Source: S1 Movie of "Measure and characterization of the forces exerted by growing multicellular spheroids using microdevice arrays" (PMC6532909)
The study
The authors place multicellular spheroids of MCF-7 human breast tumour cells, about 300 µm across, in rings of flexible PDMS (silicone) pillars. The pillars are 300 µm high, fixed at the base and free at the top. Elsewhere in the study, pillar shape is reconstructed from confocal stacks and compared with a mechanical model to estimate forces; pillars of 28 or 36 µm diameter give two stiffnesses.

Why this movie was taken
It is the live view of one spheroid in one device, supporting the basic description of the method. It is transmitted light with no fluorescent marker, 10X objective, a single panel seen along the pillar axis: the dark mass is the spheroid and the circles around it are the pillars. One frame every 10 min; the printed clock (hours:minutes) runs from 00:00 to 56:30. Scale bar 100 µm. The paper does not say which pillar diameter is shown, what the isolated posts outside the ring are for, or whether anything was handled during recording.

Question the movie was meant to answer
How do the spheroid and the surrounding pillars behave over time, and is the behaviour similar all around the ring?

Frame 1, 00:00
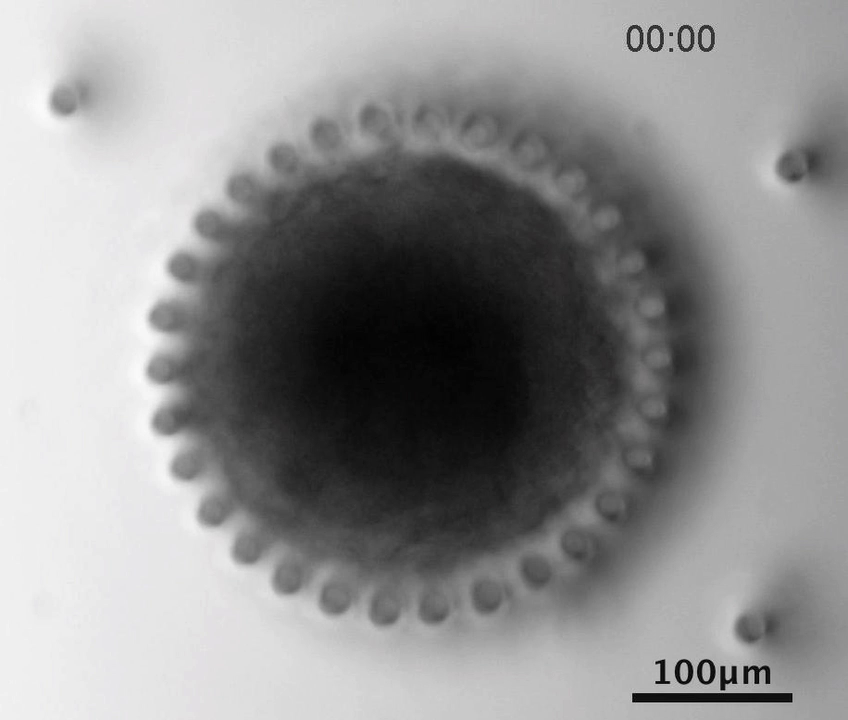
The system is a ball of MCF-7 cells, a breast tumour line that keeps epithelial character: in other work, E-cadherin junctions bind these cells to one another, and actomyosin tension carried through the junctions rounds the aggregate and gives it something like a surface tension. Division, usually fastest near the nutrient-rich rim, adds volume. The spheroid can therefore act on its surroundings in two opposite ways: growth pushes outward, while cells that adhere to a neighbouring surface and contract can pull inward. Each silicone pillar is a cantilever fixed at its base, so its bending reports the local balance between these, and the full ring can show whether that balance is uniform.

At the start the spheroid is compact and smooth-edged, roughly 270 µm across, inside a nearly circular ring of about thirty evenly spaced pillars, with no obvious bending. It sits off-centre: its margin comes close to the pillars on one flank, while a clear gap separates it from those on the opposite upper flank, so contact is probably uneven from the outset. No cells are seen spreading between pillars. The dark centre mainly reflects light passing through many cell layers, and is not evidence of a necrotic core.

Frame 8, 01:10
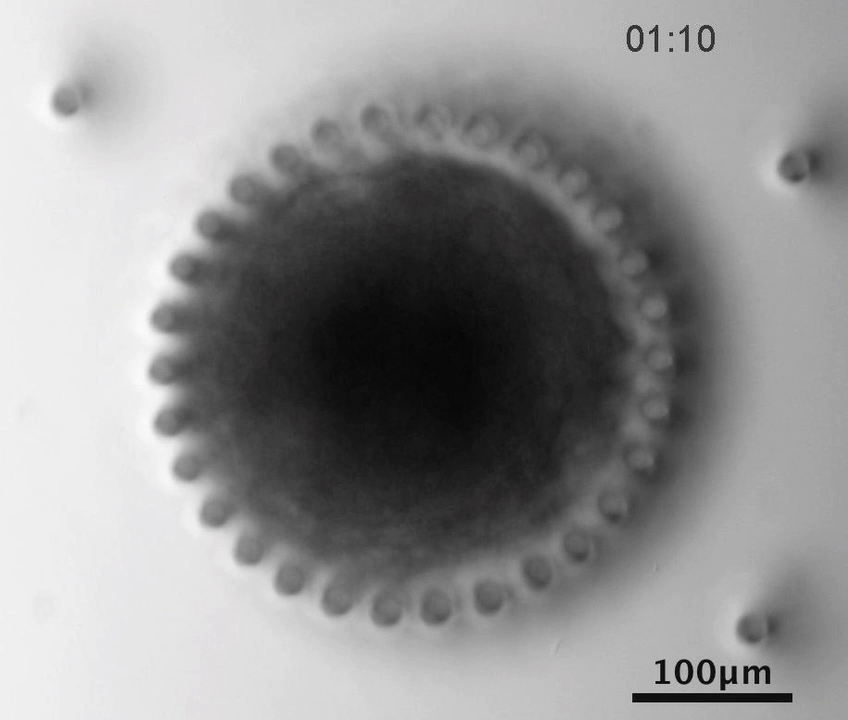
The spheroid is rearranging or resettling within the ring, but it is not yet measurably loading it. From about 00:40 a paler patch develops beside the pillars on the upper left flank and persists, so there is less tissue in the light path where the margin had been close to the posts. Meanwhile the margin facing the gap on the opposite flank becomes smoother and better defined, and the densest region looks rounder.

Growth is an unlikely cause: MCF-7 cells typically double in a day or more, so seventy minutes would add only about 1% to the diameter. More probably, cortical and junctional tension is rounding the aggregate, or the whole ball is rolling or tilting slightly; without single-cell tracking, the movie cannot separate these.

The ring pillars keep their spacing, and their tiny shift is shared by the isolated posts, so it is stage drift rather than bending. Any cell force on them is still too small to see here.

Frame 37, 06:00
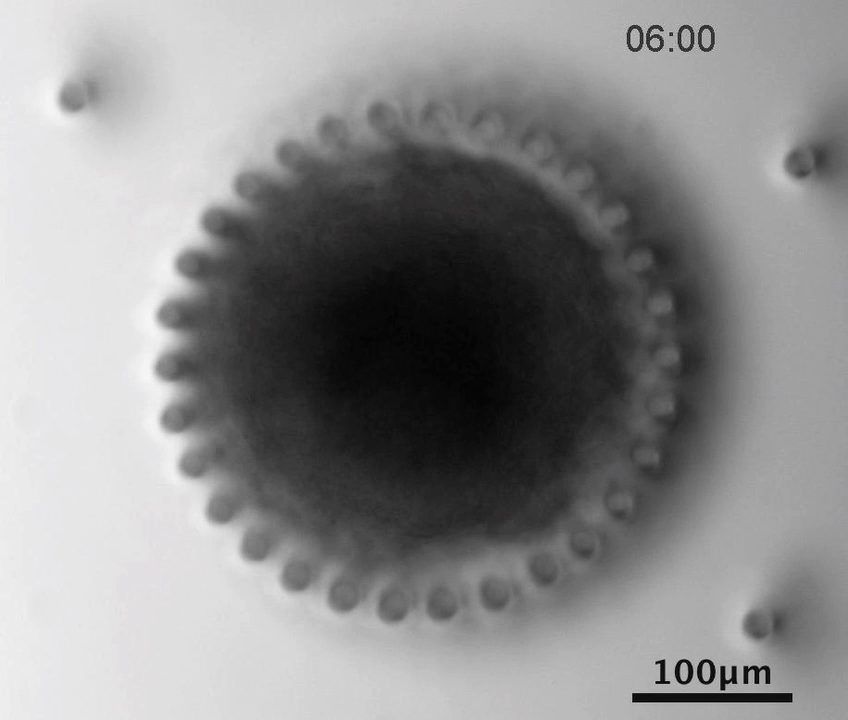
The spheroid is still settling, and it is its lower flank that changes most, while its cells are not visibly loading the ring. From about 01:50 a clear gap opens between the dense tissue and the posts at the bottom and lower right; it is widest near 03:30, closes briefly around 04:50 and is partly open again by 06:00. The lower left rim pales only slightly and not steadily, so a lasting retreat from the left posts is not supported.

A margin that opens and closes within an hour or two moves far too fast for division or death. Junctional and cortical tension probably pulls loosely packed surface cells into the aggregate, while a small roll or rocking of the unattached ball could explain why the gap comes and goes. No distinct protrusions or spread cells can be seen.

If every cell were cycling, nearly five hours of growth might add roughly 10 µm to the diameter. No such overall expansion is evident, perhaps because fewer cells divide or because compaction offsets it. Ring pillars and isolated posts shift together by about 5 µm, mostly in the last half hour, so this is stage drift, with no resolvable bending on any flank.

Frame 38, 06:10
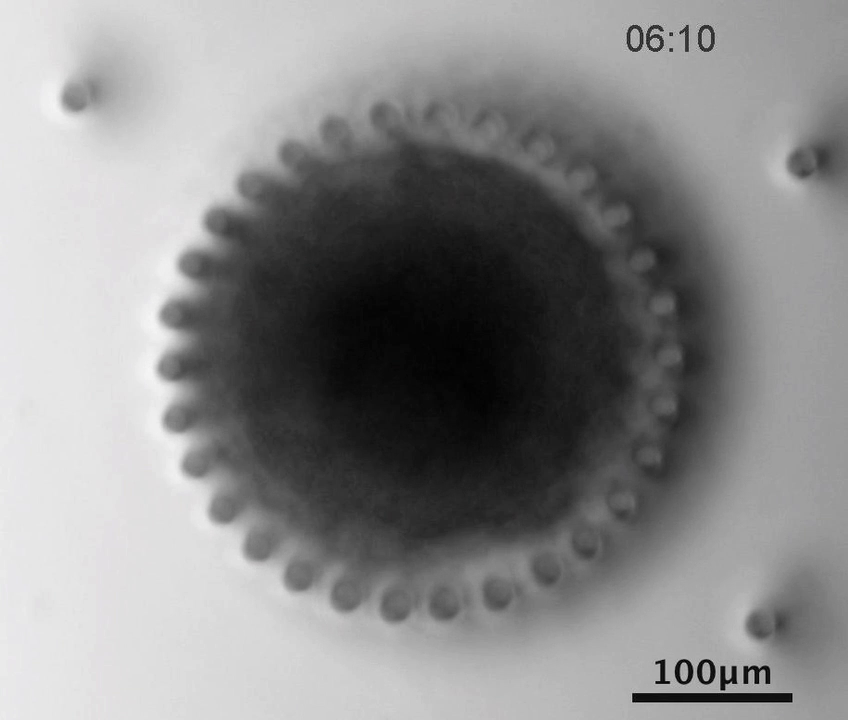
The spheroid does not visibly change its shape or its load on the ring over these ten minutes. The margin facing the upper right gap stays smooth, and the hazy band persists beside the left and lower left pillars. The core shading differs slightly, but no margin moves with it, so it is not good evidence of further compaction.

Ring pillars and isolated posts shift together by about 2 µm, which again is drift rather than bending. Actomyosin can contract or relax within minutes, so an abrupt contraction, or a sudden release of cells pulling strongly on the posts, could have shown up as local pillar movement in this interval. None appears on any flank. Tension in the spheroid is therefore probably close to balanced within the aggregate itself, or its grip on the silicone is still too weak to bend the pillars visibly. Growth is far too slow to judge over one frame.

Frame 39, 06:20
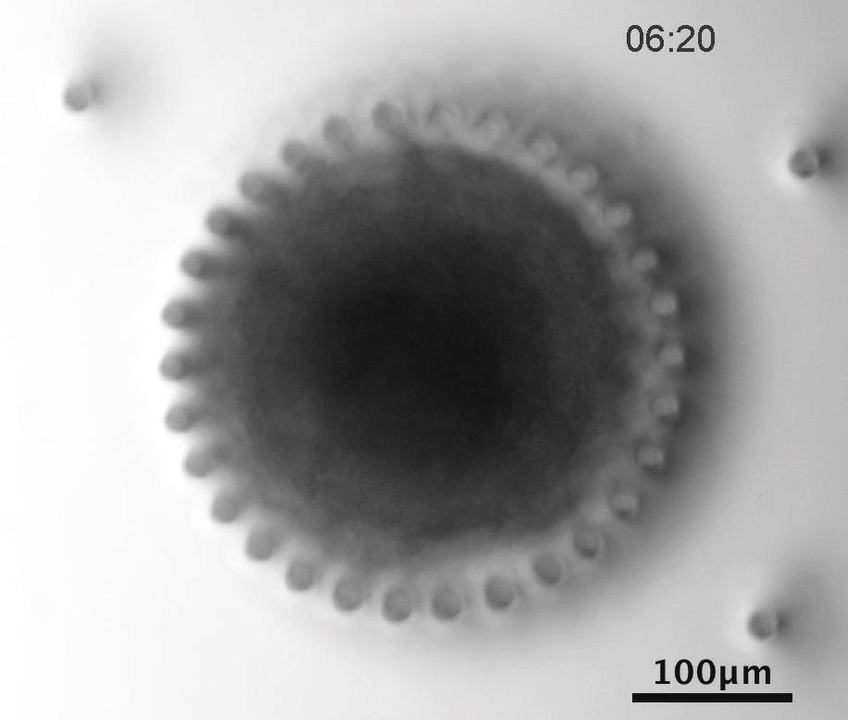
The spheroid holds its shape and still does not visibly load the ring over these ten minutes. Its tissue looks paler throughout, but the cell-free background brightens as well, so this is a change in illumination, not cells thinning, dying or loosening in the core. The margin facing the upper right gap stays where it was, and the hazy tissue beside the left and lower left pillars neither advances nor withdraws.

Ring pillars and isolated posts shift together by only about 1 µm, so no flank shows a pull or push of its own. The steady outline fits an aggregate whose junctional and cortical tension is, for now, balanced by the resistance of its packed cells. Weak adhesion to the silicone could be forming unseen, since forces too small to bend a pillar by about a micrometre would go undetected here.

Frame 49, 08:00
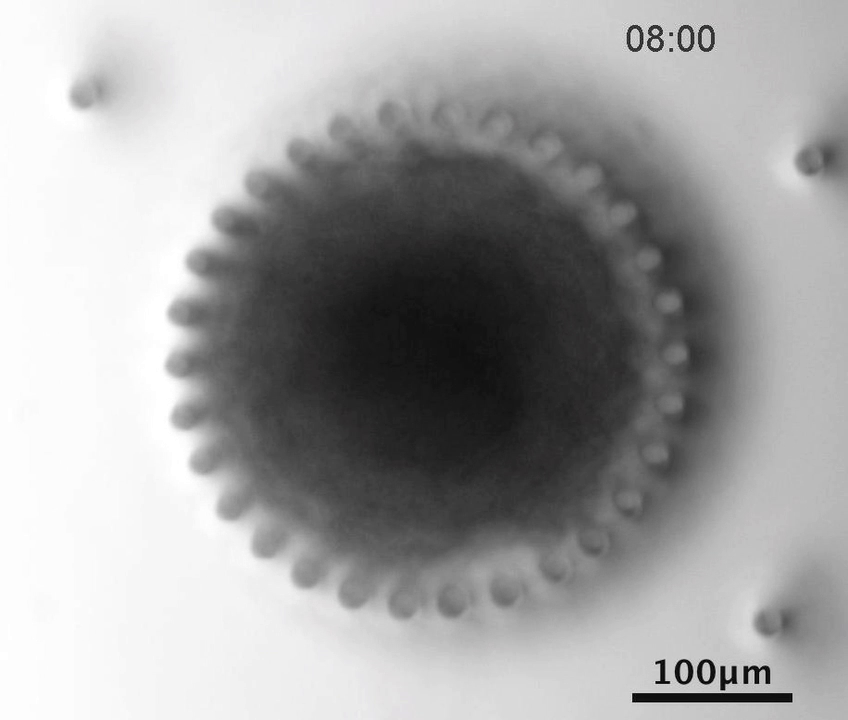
The spheroid is redistributing its tissue, and its outline is becoming less evenly round. On the lower right flank the dense margin moves toward the pillars, by very roughly 10 µm after allowing for stage drift and mostly within the first hour, while the right flank itself hardly changes. Along the lower edge the gap that opened earlier is reduced to a shallow notch facing the posts. The upper right margin, smooth until now, becomes slightly angular, while the hazy band on the left persists.

Growth over 100 minutes would move the margin by only a micrometre or two, so cells are being displaced. Either surface cells are starting to creep toward the silicone, which would locally overcome the rounding tension, or the whole aggregate is rolling. The dense core extends toward the lower right, which fits a roll, but no cell can be tracked to decide.

Most ring pillars follow the isolated posts, about 4 µm of drift. Some on the right lag by up to about 1 µm, a possible slight inward lean but too close to the measurement limit to count as traction.

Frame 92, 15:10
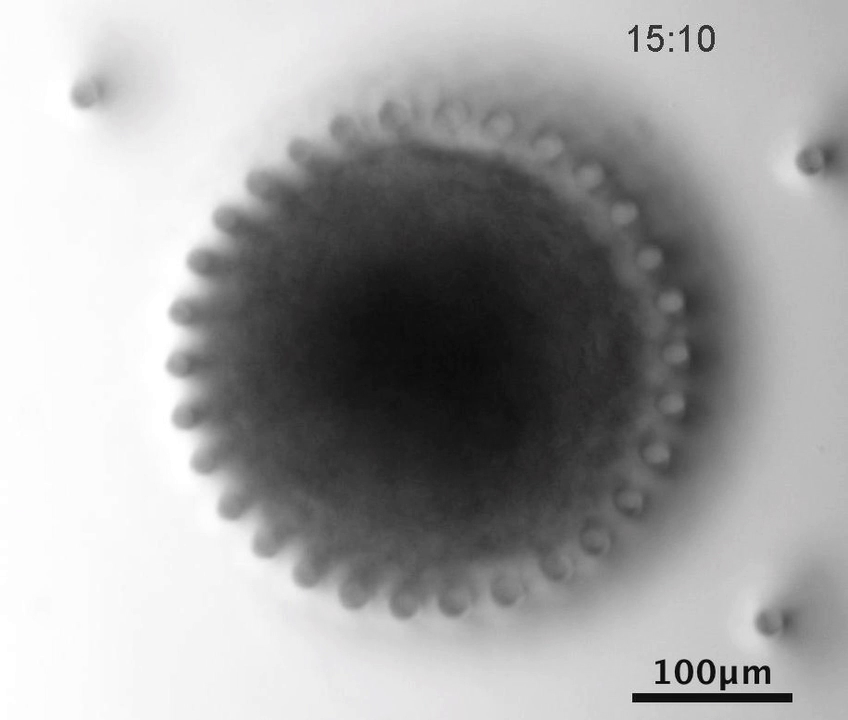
The spheroid is filling the space inside the lower part of the ring, while its upper right flank stays free. The shallow notch facing the lower posts becomes progressively shallower from about 09:00 and is essentially gone by 12:50. By 15:10 hazy, textured tissue reaches close to the lower pillars, a local advance of very roughly 15 µm, yet the upper right gap persists behind a sharp margin.

Seven hours of growth could add up to about 15 µm to the diameter if every cell cycled, so proliferation may now contribute. Growth alone should push the free margin outward too, so surface cells spreading toward the silicone, or a roll of the aggregate, probably helps. Proximity in this projection does not prove adhesion.

The ring pillars and isolated posts again shift together by about 1 µm. The possible inward lean on the right has not clearly increased, which weakens the case for traction there.

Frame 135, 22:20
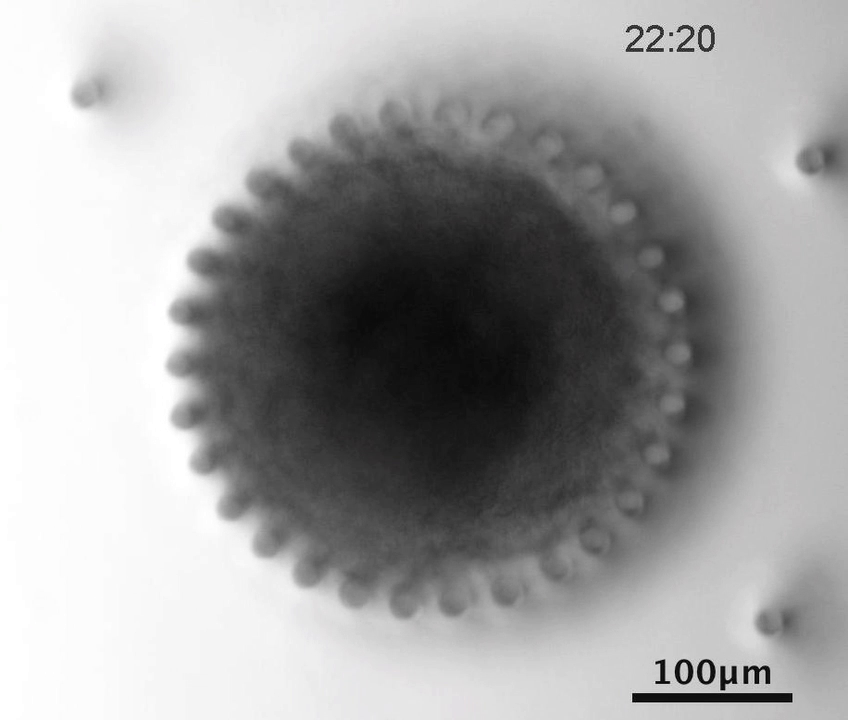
The spheroid is remodelling unevenly around its rim instead of swelling. On the top flank, the sharp margin breaks up from about 17:30, and by 22:20 hazy, textured tissue occupies much of the gap near the pillars. Farther round on the upper right, the margin stays dense, detached and somewhat straighter. On the lower right, the dense tissue recedes from about 20:00, leaving a paler, granular rim, so less tissue lies in the light path there.

Surface cells are probably loosening from the compact mass and spreading toward the silicone locally, but a slow roll could also thin one flank and fill another. The free margin has not advanced, which weakens the earlier suggestion that proliferation helps: if every cell cycled, 22 hours could add about 50 µm to the diameter. Many cells may be quiescent, or growth may be directed along the pillar axis, unseen here.

Ring pillars keep their positions relative to the isolated posts within about 1 µm, so neither growth pressure nor traction is resolved.

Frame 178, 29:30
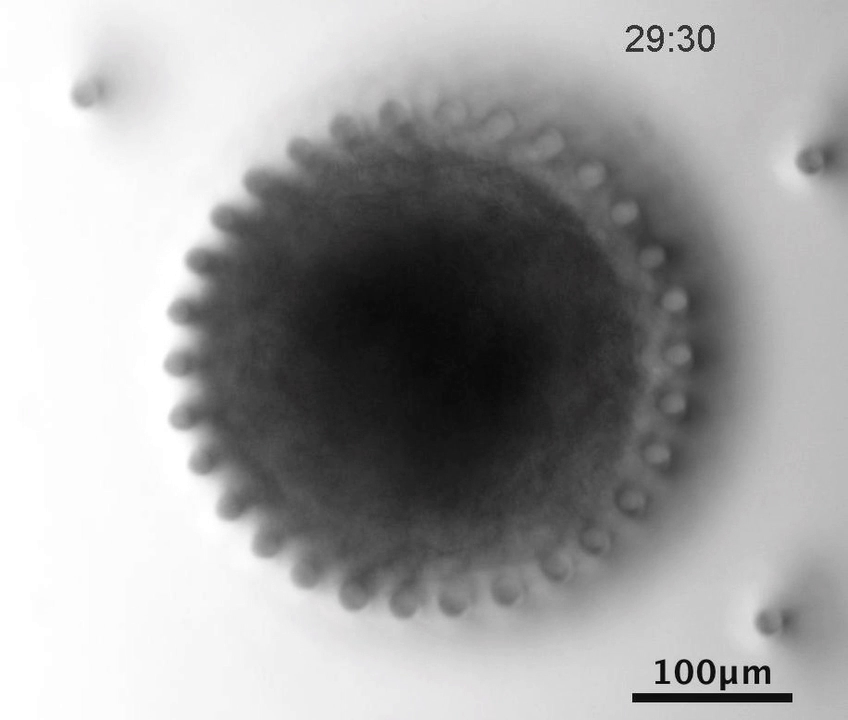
The spheroid is rounding up again on its free side, and may be starting to press the ring outward. By about 27:10 the top and upper right margin has become a smoother, convex arc, and it remains so despite small fluctuations. The right margin moves several micrometres toward the pillars, while the granular lower right rim becomes dense again.

Junctional and cortical tension could smooth this surface as cells repack, but cannot by itself explain outward movement; tissue displacement, slow rolling or some proliferation probably contributes. The sharper top margin weakens my earlier suggestion that cells there were steadily spreading onto silicone.

The isolated posts stay almost fixed, yet several pillars on the left and upper left, and to a similar extent on the right and upper right, sit about 1 µm farther out than at 22:20. Movement in opposite directions on opposite flanks fits weak pushing more than traction or drift, but is barely above the measurement limit. Two pillars beside the upper right gap look elongated, perhaps tilted, although haze or focus could do this. Any loading remains tentative.

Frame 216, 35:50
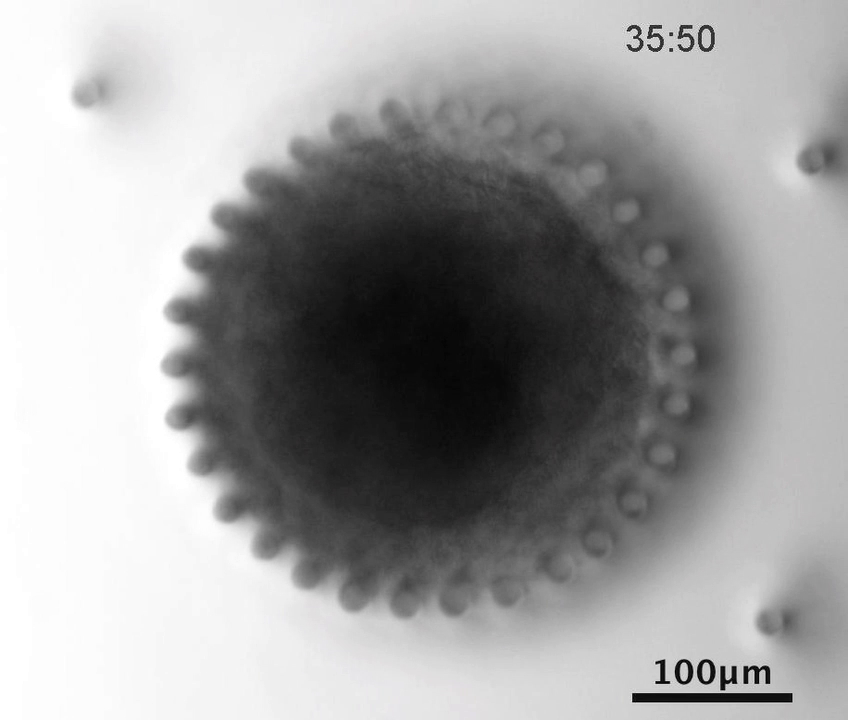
The spheroid now appears to push the ring outward on two opposite flanks. Pillars on the left bend out by roughly a further 2 µm, and those on the right and lower right by about 2–3 µm, while the isolated posts stay put. Drift would carry every post the same way, so this widening is better evidence of bending than before, and its outward direction argues against net traction. Top and bottom pillars barely move.

On the right, rough-edged tissue advances several micrometres and nearly closes the gap, so cells braced against the left posts may now also bear on the right. The slow pace fits proliferation, although flattening or repacking of the aggregate could also widen it. Contact may lie outside the focal plane.

The upper right margin stays detached but becomes rougher and more angular, so the rounding seen earlier was temporary; surface cells are probably rearranging there. The two elongated pillars look round again, so that appearance was probably haze rather than lasting tilt.

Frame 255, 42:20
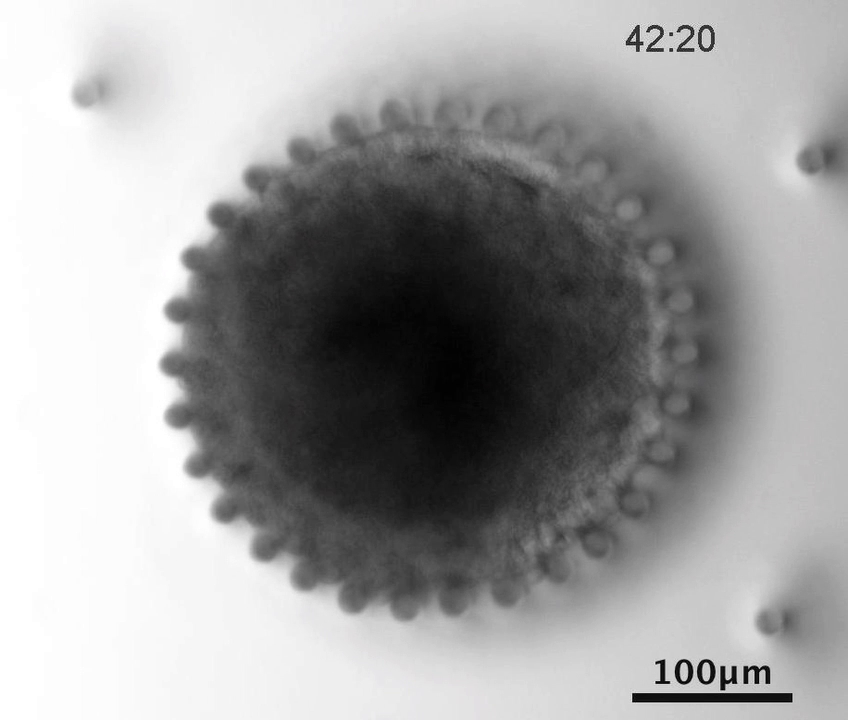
The spheroid is pressing the ring outward more strongly on the side that looked free, although its visible margin there does not advance. Three neighbouring pillars on the right and upper right move out by about 3-4 µm, those on the left and lower left by only about 1 µm, and those on the lower right barely move, while the isolated posts hold still. The dense upper right margin stays within a few micrometres of its earlier distance from the ring centre, apart from some pale tissue filling its straightened corner.

These pillars bend with a pale gap still in front of them, so the tissue that pushes them probably touches at another height, out of the focal plane. Outward movement on the right without retreat on the left argues against simple rolling or sideways shifting, and makes proliferation a likely contributor, although flattening along the pillar axis could also widen the aggregate.

The dense core narrows while paler, textured tissue spans the periphery and lower right; this fits either cells spreading into a thinner margin or a change of focus. No protrusion gripping a post is resolved, so adhesion remains unproven.

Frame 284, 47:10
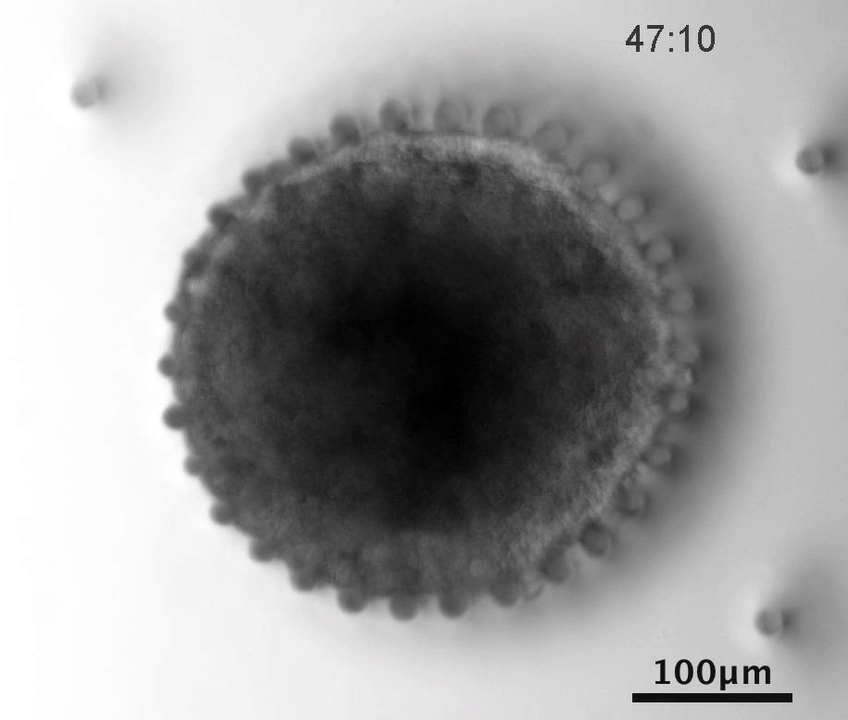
The spheroid's cells are now reaching into the gaps between the left-hand pillars, and the outward bending is levelling off. From around 45:00, tissue fills the notches between posts on the left and upper left, and by 47:10 several pillars there show only as small knobs on a nearly continuous tissue edge. Those pillars sit about 5-6 µm outside their positions early in the movie, but over this interval they change by only about 1 µm, while the isolated posts hold still.

The right-hand and upper right pillars are bent at least as far, about 5-7 µm, and one or two creep slightly farther out. On the lower right, where rough tissue crowds the posts, two or three pillars instead come back inward by about 1-2 µm. The load is thus still a net push but has stopped rising on most of the ring.

Tissue may be squeezed through the gaps as the pillars resist the growing or flattening mass, or surface cells may be crawling around the silicone. The movie cannot separate these, and tissue overlapping the posts above or below the focal plane could look similar. The lower right return fits either cells beginning to pull there or a local fall in pressure. The top keeps a pale rim inside its pillars, so engagement remains uneven around the ring.

